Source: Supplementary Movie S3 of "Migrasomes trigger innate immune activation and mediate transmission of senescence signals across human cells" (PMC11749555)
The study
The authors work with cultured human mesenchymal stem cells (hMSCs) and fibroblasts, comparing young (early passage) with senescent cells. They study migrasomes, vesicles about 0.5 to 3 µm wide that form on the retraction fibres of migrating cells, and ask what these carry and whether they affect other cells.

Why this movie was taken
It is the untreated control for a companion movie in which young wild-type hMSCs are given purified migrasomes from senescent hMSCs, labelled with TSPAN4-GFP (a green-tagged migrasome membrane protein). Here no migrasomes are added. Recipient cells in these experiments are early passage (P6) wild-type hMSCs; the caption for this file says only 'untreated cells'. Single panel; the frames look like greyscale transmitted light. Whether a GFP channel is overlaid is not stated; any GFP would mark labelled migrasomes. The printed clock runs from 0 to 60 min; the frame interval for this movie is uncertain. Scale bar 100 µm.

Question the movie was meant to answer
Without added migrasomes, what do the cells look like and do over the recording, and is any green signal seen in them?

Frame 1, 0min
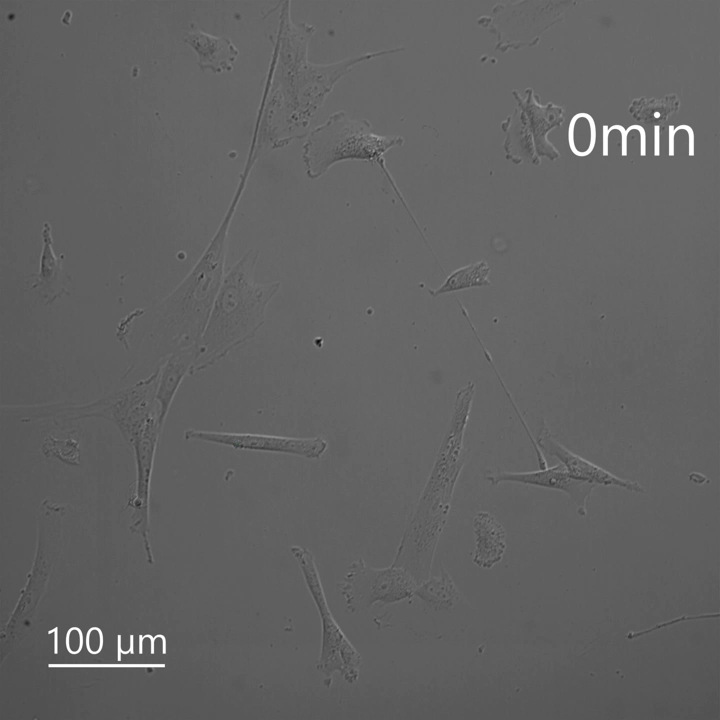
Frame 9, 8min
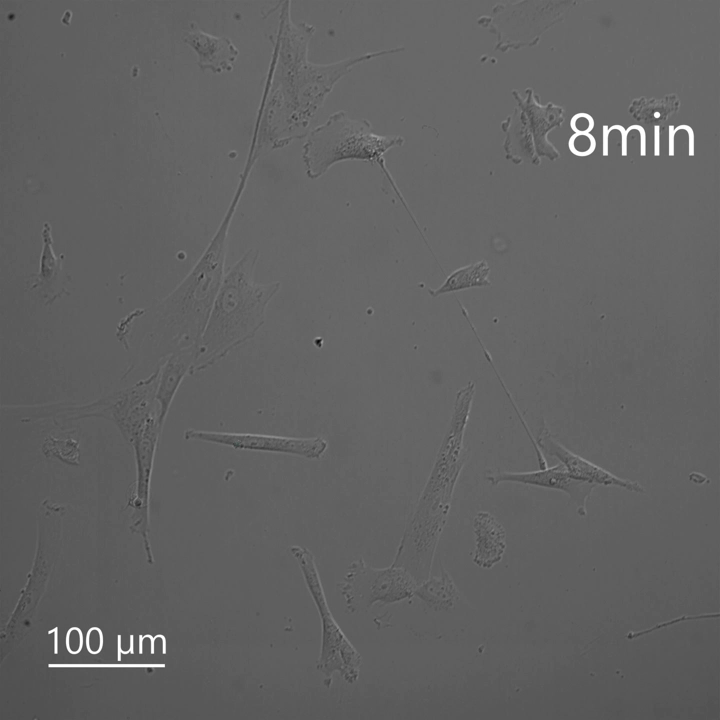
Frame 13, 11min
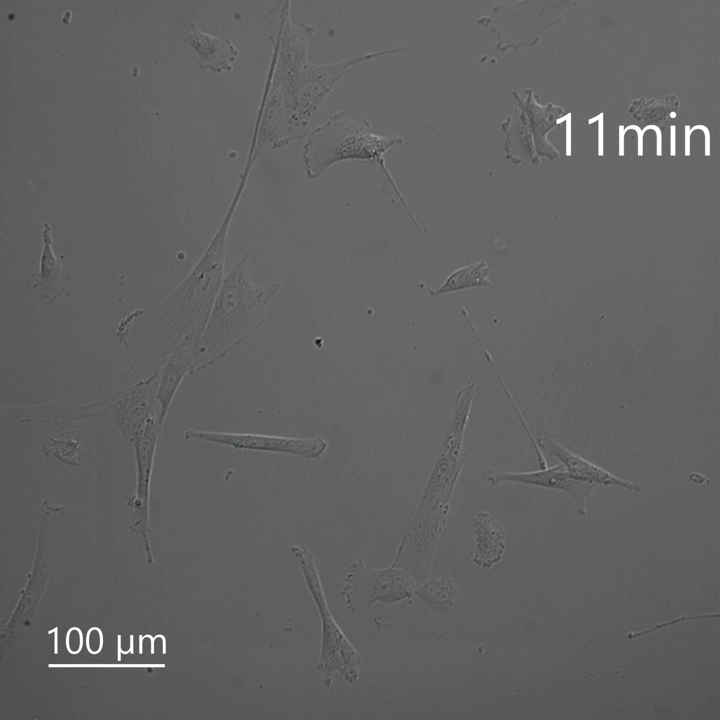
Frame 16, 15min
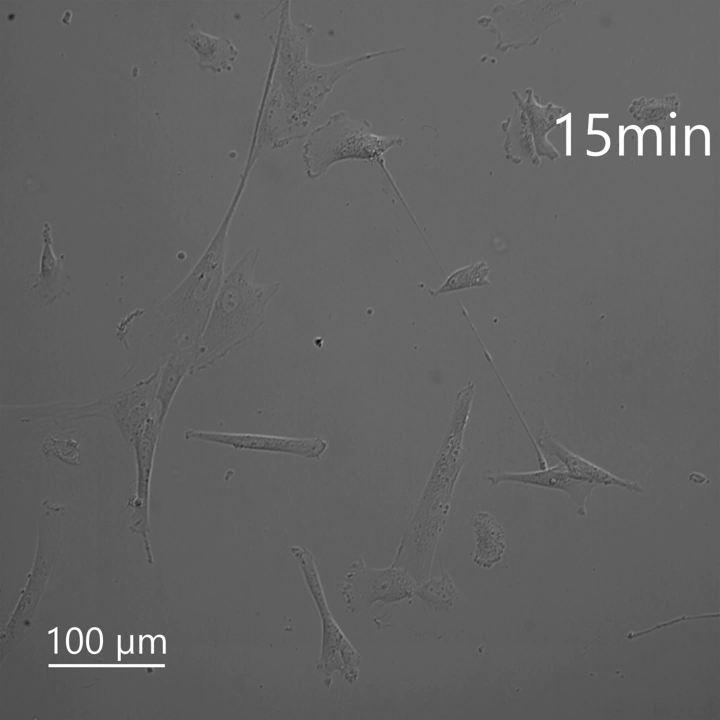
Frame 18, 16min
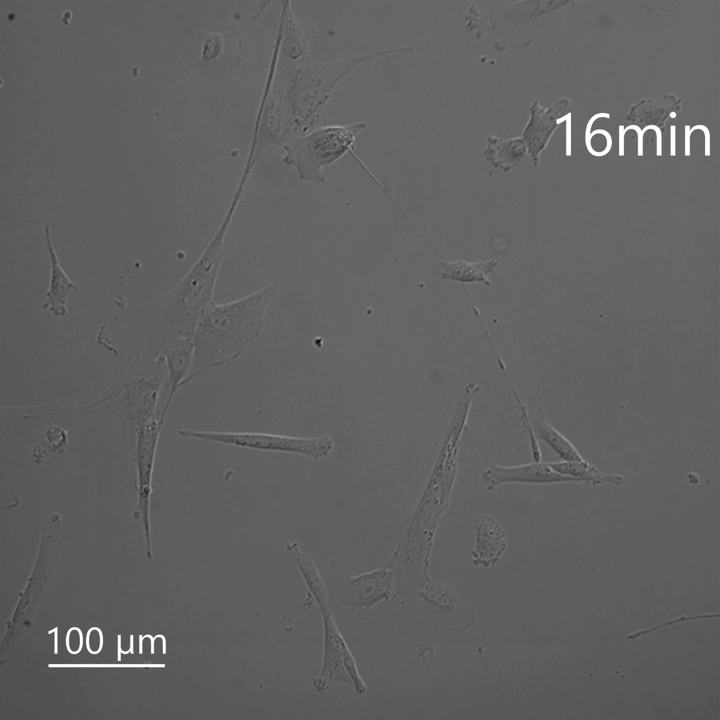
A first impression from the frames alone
One stretch of a living thread lengthens, at a rising rate, while the whole thread does not. Seen: over five independent images the two main swellings separate from about 43 to 50, 60, 73 and 95 µm, each step larger than the last (about 7, 10, 13 and 22 µm). The tiny bead between them keeps roughly its proportional position and the whole thread stays near 300 µm. Inference: this stretch elongates fairly uniformly while thread elsewhere shortens or is taken in, probably at the lower end. The rising rate could mean thinning under steady load, loss of side holds near 46 min, or faster take-in. Known: tethers and retraction fibres can bead under tension. Alternative: the swellings are cargo moving independently at different speeds.

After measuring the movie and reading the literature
Swellings on one cell thread move apart
On one thin thread between two human stem cells, two swellings move from about 44 to 96 micrometres apart in about an hour while the whole thread stays near 300 micrometres, but five bright-field pictures cannot tell whether the thread itself stretches or the swellings slide along it.

The deciding test, marks on the thread that would tell stretching from sliding, cannot be run on this bright-field movie. What follows is one thread at five times: the 62 frames hold five independent images about 15 min apart by the printed clock.

The first reader's distances hold. A thread of about 300 um joins a compact cell to a spindle-shaped one below. Its two main swellings are 43.9, 51.8, 61.8, 73.6 and 95.6 um apart, rising in 4 of 4 intervals. Total length is 305, 326, 328, 283 and 297 um, and the part below the lower swelling falls from 101 to 34 um. Static debris barely moves. The large-small-large bead order recurs in 5 of 5 images; the least certain match is image 3 to 4, where the lower swelling lies over another cell.

'At a rising rate' needs narrowing. Proportional growth is 0.165, 0.177, 0.175, then 0.262. Steady proportional growth by itself gives larger steps. A late rise this large arises by chance in 2 to 16% of simulations, depending on assumed error, and it rests on one interval.

'Fairly uniformly' is weaker still. The upper part grew 2.59-fold and the lower 1.94-fold; the small bead took half the added length above it, where uniform stretch gives 0.37. A bead taking random shares would stay this close to proportion 34% of the time, so the proportion hardly separates stretch from sliding. In the last interval growth rose down the thread: 1.10, 1.26, 1.33-fold.

Thread contrast between the beads falls from 11.0 to 2.4, as thinning would give, but the upper thread and the shortening lower thread fade too. It is not specific.

I therefore put non-uniform extension, with the beads carried along and thread lost at the lower cell, at about 50%, and sliding beads or cargo at about 40%. Better fit to proportional than linear growth favours extension. Sliding is favoured by published movement of swellings along retraction fibres and by a separation speed, about 14 nm/s, near that of mitochondria in nanotubes, 17.5 nm/s. Take-in at the lower cell is suggested by a thick foot that disappears between images 2 and 3, not shown.

The paper's Supplementary Fig. S2A is cropped from this field and shows the swellings moving apart without comment. No comparable thread was found in three other movies, so repetition is untestable. The nearest opened work is on axons, which stretch like a fluid as docked mitochondria separate. What is new is one measured stem-cell thread; interest is low to modest.

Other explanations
(1) Swellings or cargo slide along a thread that need not stretch, about 40%. For: swellings move along retraction fibres and tethers (PMC9950420); mean separation speed 52 um/h, about 14 nm/s, is near 17.5 nm/s for mitochondria in membrane nanotubes (PMC5833423); b does not follow strict uniform stretch and random shares fit its positions (34%). Against: constant sliding speeds predict a linear separation, which fits worse; fading between beads. A mixture of (1) and stretch is possible. (2) Bead mis-match, chiefly images 3 to 4 (thread shifts about 40 um, B2 over a cell fan), about 10%. For: 15 min gaps. Against: order, sizes and trend persist, and a fourth bead keeps its place in images 4-5 (38.5, 42.2 um above B1). (3) Drift or scaling: rejected by static debris.

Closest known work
Nearest opened: PMC6275320, review: axons stretch like a fluid, subcellular strain rate is tracked by docked mitochondria, and diameter falls where stretching occurs. Same: markers separate along a pulled process. Differs: neurons, labelled markers, proven stretch. PMC3823856 (opened): docked mitochondria in a velocity gradient along fly axons; same logic, neurons. PMC9950420 (opened): puncta and swellings move along retraction fibres and tubes; supports sliding; no spacing measured in passages read. PMC5833423 (opened): mitochondria move in nanotubes at 17.5 nm/s; cargo rival. PMC11900186 (opened): tension-driven bulging; no bead separation in passages read. PMC9926842 (opened): hMSC migrasomes on retraction fibres by time-lapse; no bead spacing in passages read. PMC9806176 (opened) and PMC11035862 (opened): no bead separation in passages returned. PMC7018976, PMC6334941: abstracts only. Left as new: only the measured bead separation on one hMSC thread of near-constant total length.

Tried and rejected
Drift; colour signal (channel difference at most 10 grey levels); linear rate; 'fairly uniform' stretch as a firm claim; kept proportion as a test between stretch and sliding, since random shares pass 34% of the time; thinning specific to the stretch (upper and lower thread fade too). First width profile failed on B1-b in images 1 and 2 and was redone; the image 5 b-B2 value was invalid there and was re-measured on a clear part. Beads below B2 could not be matched. Searches for separating bulges on nanotubes found no direct match.

